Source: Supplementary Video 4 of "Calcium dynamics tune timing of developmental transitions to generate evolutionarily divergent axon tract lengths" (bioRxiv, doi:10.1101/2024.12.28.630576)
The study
The authors grow brain organoids from human and mouse embryonic stem cells, slice them, and place the slices in micropatterned PDMS devices where axon tracts grow out into a channel. They compare axon growth and calcium activity between the species.

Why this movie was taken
It is one of a set of calcium recordings from human and mouse axon tracts at different ages. This one shows an axon tract of a mouse organoid slice (E14 mouse embryonic stem cells) at day 19; no drug treatment is listed. Neurons express the calcium reporter GCaMP7f, delivered by AAV1 virus (brighter when calcium rises). Single panel, shown in false colour; the colour scale is not explained, but dark blue/purple appears to be low signal and orange to white high. Single-plane spinning disk confocal, 60x water lens, one frame per second, 0 to 300 s (301 frames, clock printed). Scale bar 10 µm. The round bright objects are not identified by the paper.

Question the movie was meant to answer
Does calcium signal change in the axons over five minutes and, if so, where, when, and how does the timing compare between axons?

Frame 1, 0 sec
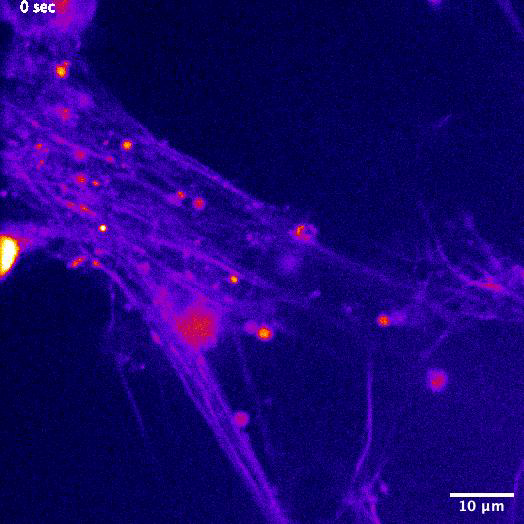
These are axons from mouse neurons that have left the organoid slice and bundled together: a broad tract, in which individual fibres can still be followed, splays into a tight fascicle and looser strands, with a few axons running alone. In neurons generally, an action potential travelling along an axon opens voltage-gated calcium channels. Calcium enters within milliseconds, then pumps, exchangers, mitochondria and ER clear it. GCaMP7f in the cytosol brightens when it binds this calcium; in fly visual neurons its signal halves in about 0.3 s (PMC10060165). One frame per second can therefore catch bursts, but it can miss single spikes and cannot resolve the direction of conduction. The recording asks whether these axons fire, and whether neighbours fire together, as expected if their parent neurons share a network, or independently.

At the start, most axon shafts give a weak, fairly even signal, consistent with resting calcium, and no stretch of axon stands out as strongly active. The brightest signals come from compact bodies. Those of 1–2 µm could be varicosities, beads on degenerating axons, or autofluorescent debris; the roughly 7 µm body where the fascicle leaves the tract is probably a cell body or large swelling. Brightness also depends on reporter expression and focus, so a single frame cannot separate high calcium from abundant GCaMP; only change over time can.

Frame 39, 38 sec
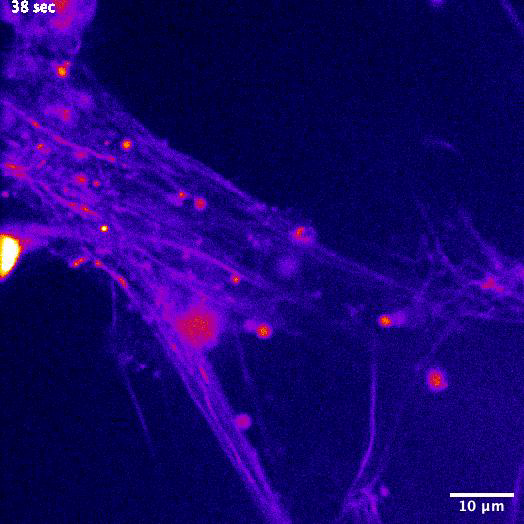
Individual axons now show calcium rises, and mostly at different times. A thick process, or small bundle, that runs beside the very bright body into the tract brightens along roughly 15 µm, peaks at 13 s and is near baseline by 15 s. A patch where the tract enters the field flashes for about one second at 10, 27 and 38 s. Two thin mid-tract fibres flash together at 33 s over about 20 µm, so they may be branches of one axon. Other shafts stay near their starting level, so a general focus or illumination change is unlikely.

The flashes fit short spike bursts followed by calcium clearance, and their staggering suggests that these parent neurons are not yet firing as a group. A thin upper axon brightens slowly and stays so, which could reflect slower calcium handling or reporter moving into focus.

On the tract's lower edge, the change is probably transport rather than firing. A small bright body slides several micrometres toward the tract's entry between about 7 and 14 s, at close to 0.8 µm per second, and a short bright stretch remains there. Retrograde endosomes in mouse hippocampal axons average a similar speed (PMC6385319), but this body's identity, and the direction of its cell body, are unknown.

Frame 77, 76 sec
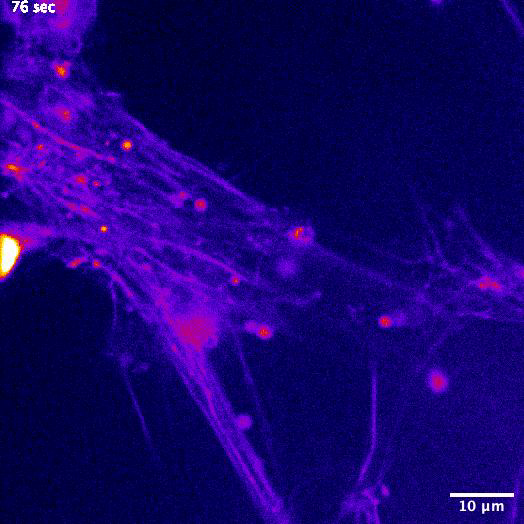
Some separate parts of the tract now rise together: at 68 s the process beside the very bright body, the patch at the tract's entry and a distal strand nearly 70 µm away all gain calcium in the same second. The process and the distal strand then peak at 69 s and fall together over about 4 s, while most other shafts hold steady. Their matching courses suggest that the strand continues the process beyond the focal plane, or that both belong to neurons sharing drive.

The process is active repeatedly, having risen weakly at about 44 s. Such transients fit recurring spike bursts with calcium cleared between them. The patch keeps flashing for about one second each time, at 43, 62, 68 and 76 s. Most of these come without the process, so the overlap at 68 s may be chance or a small shared event.

The thin upper axon stays bright throughout, so near-continuous firing, slow calcium clearance or simply more reporter in focus remain possible. The short lower-edge stretch fades and moves about 2 µm outward near 60 s, which suits a mobile varicosity or organelle, or slow focus drift, better than a spike burst.

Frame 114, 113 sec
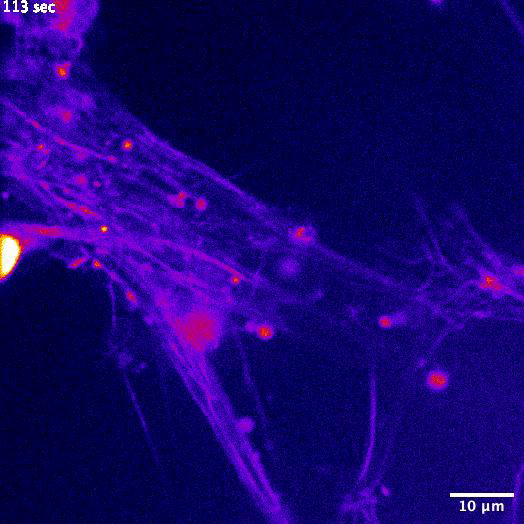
The process beside the very bright body remains the most active element, and its calcium events now come closer together. Its signal stays raised and uneven from 88 to about 98 s, is strongest at 96 s, settles near baseline for about ten seconds, and climbs again along about 15 µm at 113 s. With the earlier strong rise at 69 s, this fits repeated spike bursts of varying size and spacing rather than a fixed rhythm. The distal strand rises with it at 96 s and again weakly at 113 s, which supports a continuous axon or common drive.

The patch where the tract enters the field flashes once, at 95 s, one second before the process's strongest rise. Because the process was already active from 88 s, the patch is unlikely to have started that run. A thin mid-tract fibre flashes at 78 s with neither of them, so solitary firing continues too.

The thin upper axon stays brighter than its neighbours but gradually fades, which weakens the idea that it fires continuously at a constant rate. On the lower edge, the displaced swelling brightens from about 82 s and stays put. This suits a varicosity that moved and stalled, or one drifting into focus, better than firing.

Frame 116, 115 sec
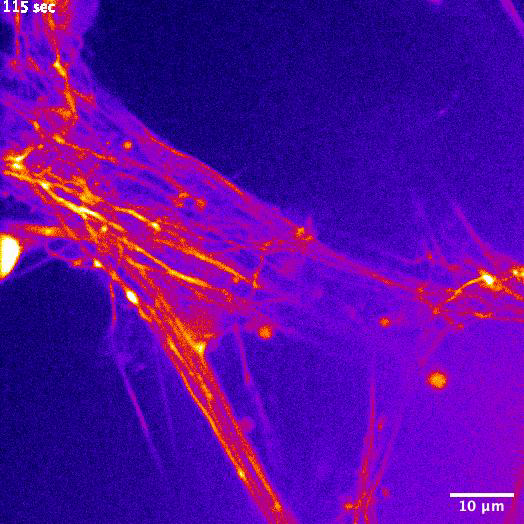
Many axons now fire together: within 2 s, calcium rises across the broad tract, down the tight fascicle, in the distal strands and, more weakly, in lone axons. Most axons have made nearly half of the rise at 114 s and the rest by 115 s, as expected if spikes arrive faster than calcium is cleared. The parent neurons were probably recruited into a shared network burst, though a mass depolarization is possible. One frame per second cannot order most axons or show the direction of conduction.

The process beside the very bright body, already slightly raised, gains little at 114 s and jumps at 115 s. It therefore seems to join slightly late rather than lead. Axons active at different times until now can still take part in a common event.

Compact bodies inside the tract barely change and the probable cell body at the fascicle's origin rises less than the brightest fibres beside it, which argues against an illumination change. The large round body beyond the fascicle is an exception: it brightens more than the haze around it, so it may be a live swelling or cell. The haze is probably light from active axons outside the focal plane. The lower-edge swelling also brightens sharply, so it is probably a varicosity on a live axon.

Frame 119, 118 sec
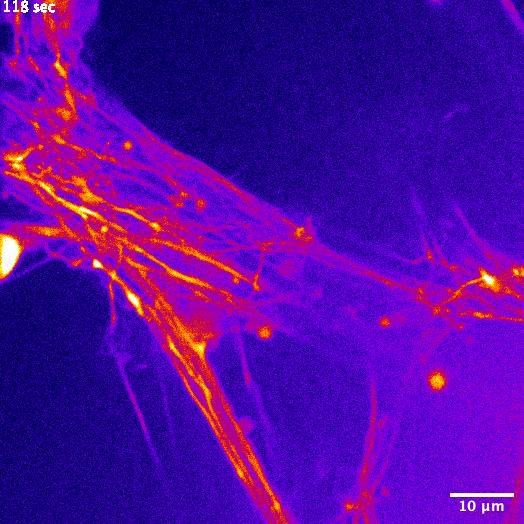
The axons fire together a second time, about four seconds after the first rise began. Calcium falls across the tract, fascicle and distal strands through 116 and 117 s, losing about two-thirds of its rise in a typical shaft, then climbs again in most of the same axons within one second by 118 s. The fast rise and slower fall fit a volley of spikes followed by calcium clearance and GCaMP7f unbinding. Rapid recovery and repetition make the sustained mass depolarization I considered less likely, and favor a network burst with repeated volleys.

Participation is not identical: the tract's upper-edge axons and some distal strands return more weakly than at 115 s, while one distal strand is brighter, so different neurons probably fire more or fewer spikes in each volley. The process beside the very bright body falls much less by 117 s and then rises with the rest, suggesting extra firing or slower clearance on top of the shared drive. The lower-edge swelling follows the shared fall and rise, supporting a varicosity on a live axon, whereas several round bodies stay steady.

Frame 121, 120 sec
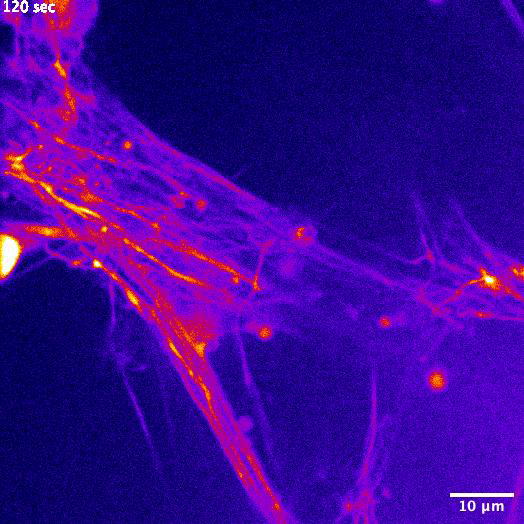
The second volley is ending, and the axons are clearing its calcium together. The signal stays high across the tract, fascicle and distal strands at 119 s, only slightly below its 118 s level, then drops in most of them by 120 s. The first event was already fading one second after its peak, so the second probably included a few more spikes around 118–119 s, although a peak falling between frames could look the same. The shared fall suggests that the parent neurons stopped firing within about a second of each other.

The process beside the very bright body is the exception: it stays high, perhaps slightly higher, as its neighbours fall. This strengthens the case for extra firing of its own over slow clearance alone. Some mid-tract axons remain brighter than others, through residual calcium or more reporter. The lower-edge swelling dims with the shafts, and the haze beyond the fascicle fades too, as expected if it comes from out-of-focus active axons.

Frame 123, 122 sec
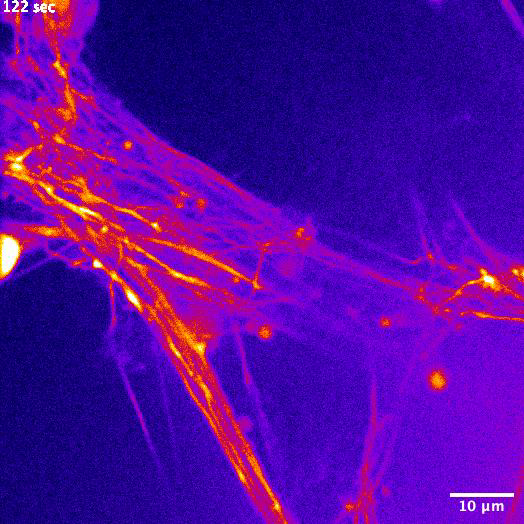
The axons fire together a third time, so the network burst is now a train of volleys that begin about 4 s apart (114, 118 and 122 s). Calcium keeps falling through 121 s across the tract, fascicle and distal strands, then climbs within one second in most of the same axons, including the lone axons below the tract. The similar spacing suggests that the parent neurons, or the synapses linking them, recover for a few seconds before being recruited again. In other cultured networks, synaptic depression and slow potassium currents can set such pauses, but this movie cannot identify the cause.

The process beside the very bright body joins this volley too, but with a smaller swing: it loses only about a fifth of its rise by 121 s and regains it at 122 s. Shared drive therefore reaches it, while extra spikes or slower clearance in a thicker process would fill in its troughs. The lower-edge swelling again rises with the shafts, while several round bodies barely change.

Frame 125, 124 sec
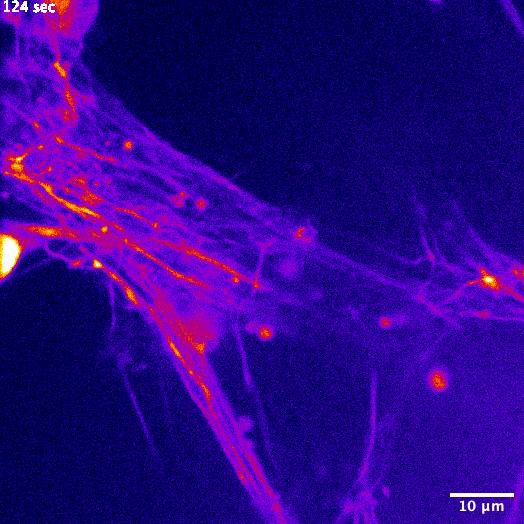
The third volley has ended, and the axons are clearing its calcium. Signal falls modestly by 123 s and much further by 124 s across the tract, fascicle, distal strands and lone axons, with no new rise. The decline over one to two seconds again fits spikes stopping together, followed by calcium removal and GCaMP7f unbinding, although any late spikes would slow the first part of the fall. If the 4 s spacing holds, another volley would begin at about 126 s.

The process beside the very bright body loses little while its neighbours fade. It has stayed high for ten seconds, but each shared volley also renewed its calcium, so that persistence alone does not require independent firing. Its slower fall now points to a few extra spikes or slower clearance.

The mid-tract axons and lower-edge swelling dim but stay brighter than their neighbours, probably through residual calcium or more reporter. The probable cell body at the fascicle's origin changes less than the axons beside it, so it gives little sign of joining the volleys.

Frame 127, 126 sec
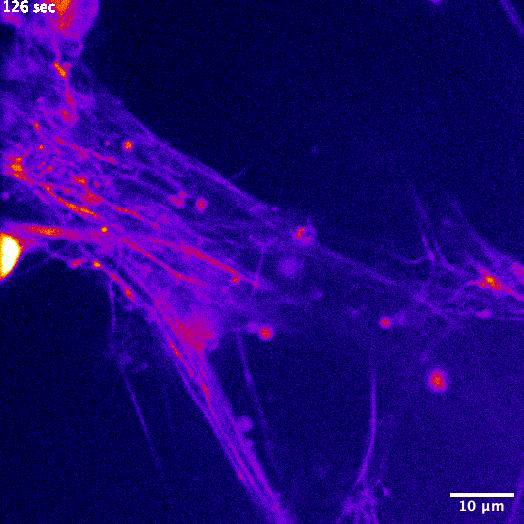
The axons keep clearing calcium and no fourth volley arrives when the 4 s spacing would place it, so by 126 s the train has either paused or stopped. Signal falls again at 125 s and further at 126 s across the tract, fascicle and distal strands, to about a tenth of the first volley's rise, without any shaft rising on its own. The parent neurons therefore probably stayed silent together, as would happen if synaptic depression or slow potassium currents outlasted the drive to the network, though a weak volley of few spikes could be missed.

The brightest mid-tract axons and the lower-edge swelling lose signal over the same two seconds but remain above their neighbours. This fits residual calcium after stronger firing, or simply more reporter. The process beside the very bright body has now lost about a third of its rise, far less than its neighbours, so its firing is easing or its calcium clears more slowly. Several round bodies hold steady, which argues against a focus or illumination change.

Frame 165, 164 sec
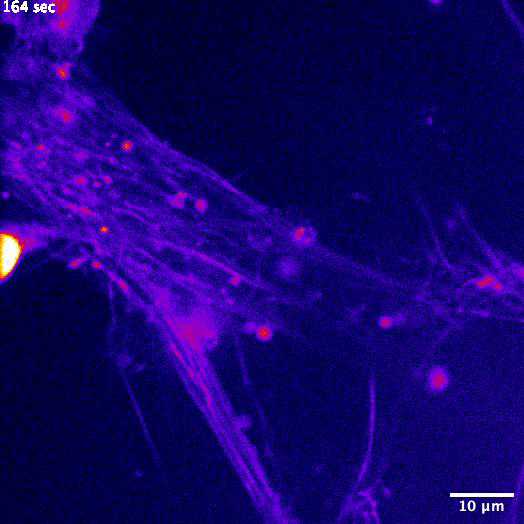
The axons have gone quiet as a population: calcium returns to near its pre-burst level in most of the tract, fascicle and distal strands by about 130 s, and no shared volley follows up to 164 s. In other cortical cultures, volleys also come in series separated by long silences, explained in a model by brief synaptic depression plus slower cellular adaptation (PMC3795681); the cause here is unknown.

Separate activity is thinned out too. The process beside the very bright body clears its calcium by about 134 s, later than its neighbours, and then stays at baseline despite its repeated activity before the burst. The patch at the tract's entry flickers until about 135 s, flashes at 143 and 146 s, then falls silent. The shared burst may have left these neurons less excitable.

Silence is not complete. At 160 s the paired thin fibres in mid-tract and a lone axon leaving the lower edge flash together for one to two seconds, the lone axon along some 30 µm, so a few neurons can still fire outside a network burst.

The brightest mid-tract axons lose nearly all their excess signal, so residual calcium explains it better than extra reporter. The lower-edge swelling fades and lies about 2 µm nearer the tract's entry, suggesting a mobile varicosity or focus drift.

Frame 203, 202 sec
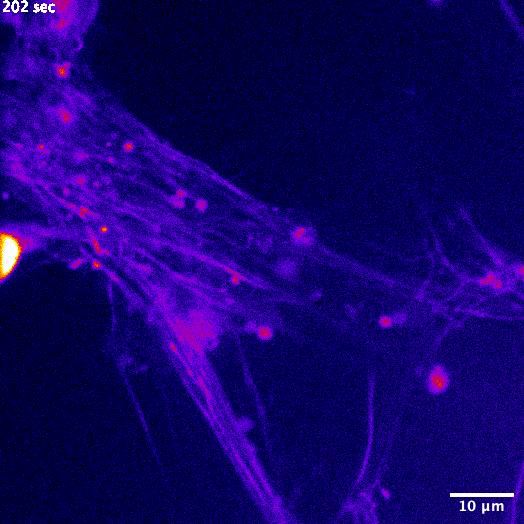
Network-wide firing has not returned, but one axon in the fascicle produces its own calcium rise. Near the fascicle's origin it brightens along roughly 9 µm from 194 s, peaks at 195–196 s, most strongly in a spot about 1 µm across, and is near its earlier level by about 200 s, while adjacent shafts hold steady. A brief spike burst followed by clearance is likely. The spot is probably a varicosity, where calcium channels or reporter may be concentrated. Local calcium release is also possible, since the rise is not seen along the axon's whole visible length.

The patch at the tract's entry resumes at 199 s with another one-second flash. Its silence since 146 s was far longer than its earlier gaps of up to 19 s, as expected if the network burst left its neurons temporarily less excitable. The process beside the very bright body stays at baseline throughout.

The lower-edge swelling persists to about 189 s, then fades and is gone by 202 s, as a short bright stretch grows several micrometres back toward the tract's entry. This could be transport, but the stretch is already faintly visible before the swelling is gone, so separate local activity is equally plausible.

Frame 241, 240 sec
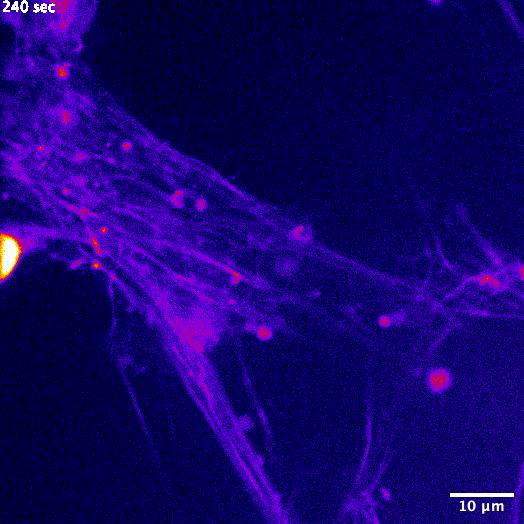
Separate activity returns while the population stays quiet. The process beside the very bright body is raised from about 218 to 237 s, with small peaks near 221, 226 and 231 s, after some 80 s at baseline following the network burst. Its largest rise, at 226 s, is about half of that at 69 s, so it probably fires several short, weak bursts. The patch at the tract's entry is active again as well, flashing at 205, 217, 228, 233 and 236–237 s, mostly out of step with the process.

No shared volley appears between 202 and 240 s, so the train at 114–122 s remains the only network burst seen. Single processes have thus recovered their firing before the network as a whole is recruited again. The long wait could reflect weak or infrequent drive, or slow adaptation that still keeps the population below the threshold for a joint event.

Other changes are slower. A short bright stretch where the process meets the tract comes and goes over ten seconds or more, without such sharp rises, which suits a moving organelle or varicosity, or focus drift, better than firing.

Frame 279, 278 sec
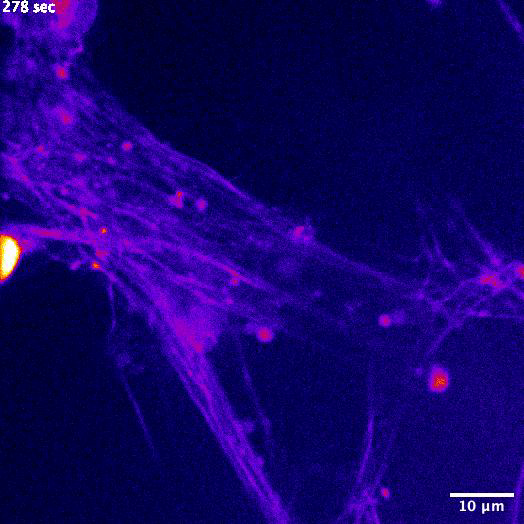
The process beside the very bright body is active twice more while the population as a whole stays quiet. Its calcium rises weakly from about 265 to 270 s, eases, and climbs again from 274 s, remaining raised along roughly 13 µm into the tract at 278 s. Both rises are weaker than those near 69 and 96 s, so shorter or sparser spike bursts are likely. Its recovery also argues that its silence after the network burst was not caused by lasting damage or reporter loss; whatever reduced its activity was probably reversible.

Other elements fire on their own schedule. The patch at the tract's entry flashes at 250 and 262 s, and the paired thin fibres in mid-tract flash together at 251 s, as they did at 33 and 160 s, which again suggests branches of one axon. No shared volley is seen, so the population has gone more than 150 s without another train.

Where the process joins the tract, a short bright stretch loses signal between 253 and 259 s and stays weaker. Its fading precedes the new rises, so it is probably separate: a varicosity or organelle shifting, focus drift, or slow local calcium clearance.

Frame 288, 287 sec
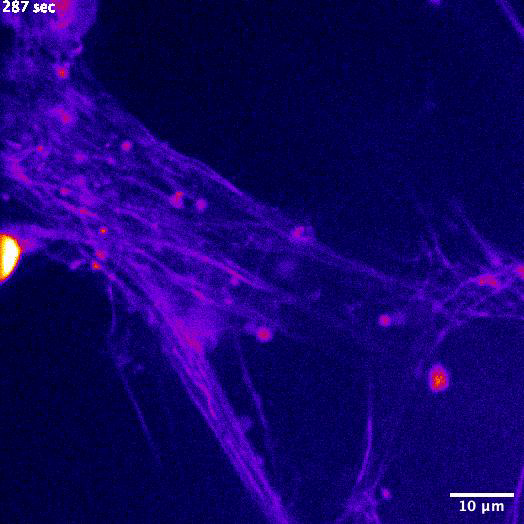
The process beside the very bright body finishes its solitary burst and clears the calcium. Its signal, raised since about 274 s, is strongest at about 280 s, then falls unevenly and is close to baseline by 284–286 s. This fits a run of spikes that stopped, followed by calcium removal and GCaMP7f unbinding. The event lasts about ten seconds and is only about a third as large as the rise at 69 s, so it resembles the low, prolonged run at 88–98 s more than the sharp early transients. Sustained low-rate firing is therefore likelier than one strong burst.

The rest of the axons did not join in: the tract, fascicle and distal strands show no shared rise. Its parent neuron therefore probably fired without recruiting the wider network.

A thin axon in the fascicle and a short mid-tract stretch become slightly clearer from about 280–284 s and remain so. Other fibres also sharpen, so a small focus shift is likelier than firing, although weak sustained activity cannot be excluded.

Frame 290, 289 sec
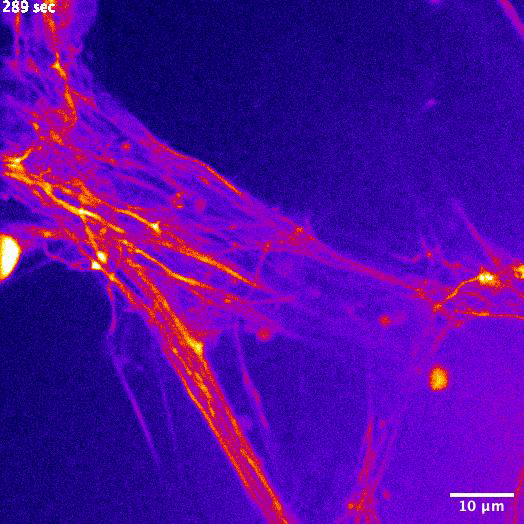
The network burst returns: after nearly three minutes without a shared event, calcium rises across the tract, fascicle and distal strands within one second at 288 s and climbs further in most axons by 289 s. Renewed recruitment of the parent neurons, with spikes arriving faster than calcium is cleared, is likely. The roughly 174 s between onsets supports infrequent drive or slow recovery, and shows that the long silence was not lost capacity to fire.

Timing is shared but not identical. A lone axon leaving the tract's lower edge has reached nearly its full level at 288 s and gains little more at 289 s while most others still climb, so it probably fired early or stopped sooner. The process beside the very bright body is late again: it makes only about a quarter of its rise at 288 s, against about 60% in a typical axon. It had fired alone until seconds earlier, but a late joiner is unlikely to be the trigger.

Two compact bodies at the tract's lower edge brighten sharply, suggesting varicosities on live axons. The large round body beyond the fascicle also brightens well above the haze around it and is already falling relative to it at 289 s. Most other round bodies barely change.

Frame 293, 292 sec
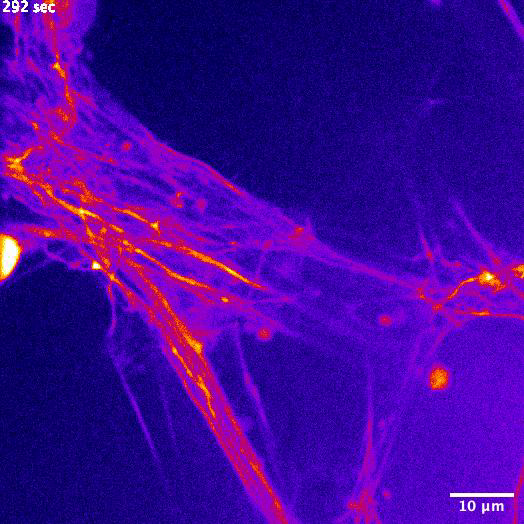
The axons fire a second volley together, so this network burst is also a train. Calcium eases by 290 s and falls much further by 291 s across the tract, fascicle and distal strands, then climbs in most of the same axons within one second at 292 s. The roughly 4 s between rises (288 and 292 s) matches the spacing of the first train, which suggests that the same recovery process paces both.

Participation is again uneven. The tract's upper-edge axon and parts of the fascicle return below their 289 s level, as upper-edge axons did in the first train's second volley, probably with fewer spikes so far. The process beside the very bright body falls only slightly at the 291 s trough, again outlasting its neighbours, and rises with them at 292 s.

Of the two lower-edge compact bodies, one stays bright, but the other fades by 291 s and does not return. That varicosity's axon probably skipped this volley, though movement out of focus is possible.

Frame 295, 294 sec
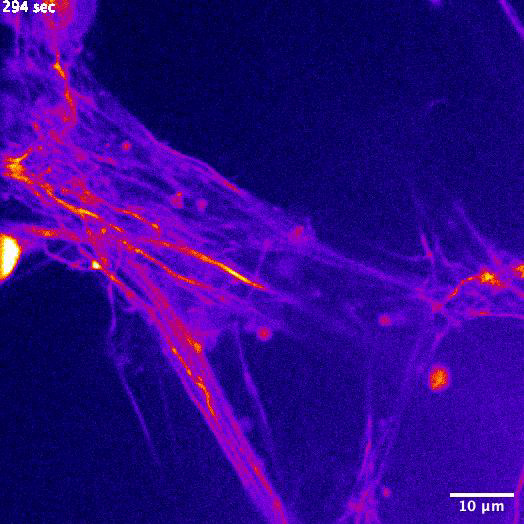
The axons' second volley peaks and then ends together. Calcium climbs a little further at 293 s in much of the fascicle and several mid-tract axons, then drops by 294 s across the tract, fascicle and distal strands, while the haze beyond the fascicle fades. Spikes probably continued for up to a second after the rise at 292 s, then stopped almost together, leaving pumps and exchangers to clear the calcium. Even at this peak, the fascicle and the tract's upper edge stay below their 289 s level, which supports a volley of fewer spikes in those axons, although incomplete calcium-channel recovery could look the same.

Clearance is uneven. One mid-tract axon keeps its distal stretch bright at 294 s as neighbours fade, probably through later spikes or more residual calcium. The process beside the very bright body dims only modestly, again outlasting most shafts. The remaining lower-edge compact body stays bright, and most round bodies change little, which argues against a focus change. If the 4 s spacing holds, a third volley is due near 296 s.

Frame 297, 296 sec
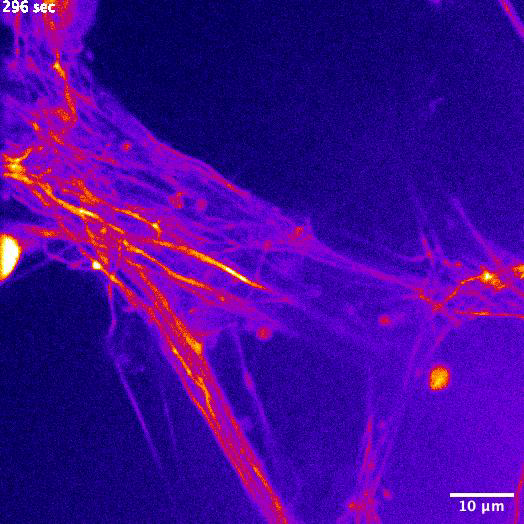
The axons fire together a third time, on schedule, so this network burst now has volleys starting at 288, 292 and 296 s. Calcium clears further at 295 s across the tract, fascicle and distal strands, then climbs in most of the same axons within one second, including the lone axons below the tract. The 4 s spacing is the same, to the nearest second, as between the onsets at 114, 118 and 122 s. This strengthens the idea that a recovery step such as relief of synaptic depression or decay of slow potassium currents paces the volleys, though the frames cannot say which.

The process beside the very bright body takes part again, dipping less than its neighbours at 295 s and rising at 296 s, as it did in the first train. The mid-tract axon that stayed bright at 294 s dims by 295 s and recovers at 296 s, so its delayed fall did not keep it from the next volley. The large round body beyond the fascicle brightens by more than the haze around it, as at 288 s, so it probably has its own calcium rise or is crossed by an active axon.

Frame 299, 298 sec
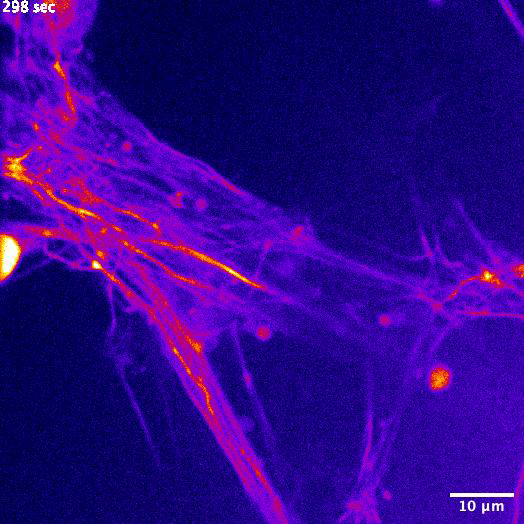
The axons' third volley peaks and ends together, much like the second. Calcium climbs slightly at 297 s across the tract, fascicle and distal strands, then falls by 298 s in most of them, including the lone axons below the tract. Spikes therefore probably continued for up to a second after the 296 s rise, then stopped within about a second across the population, leaving clearance to dominate.

The process beside the very bright body peaks at 297 s, reaching its highest level of this train, and keeps most of that signal at 298 s. Its parent neuron therefore stays engaged to the end, with a slower fall that suggests extra spikes or slower clearance. The mid-tract axon's distal stretch and one thin fascicle axon also stay brighter than their neighbours, probably through residual calcium after stronger firing or more reporter.

The large round body beyond the fascicle holds at 297 s and dims at 298 s along with the axons, as expected if it shares their drive. With 4 s spacing, a fourth volley would be due near 300 s, whereas the first train stopped at three.

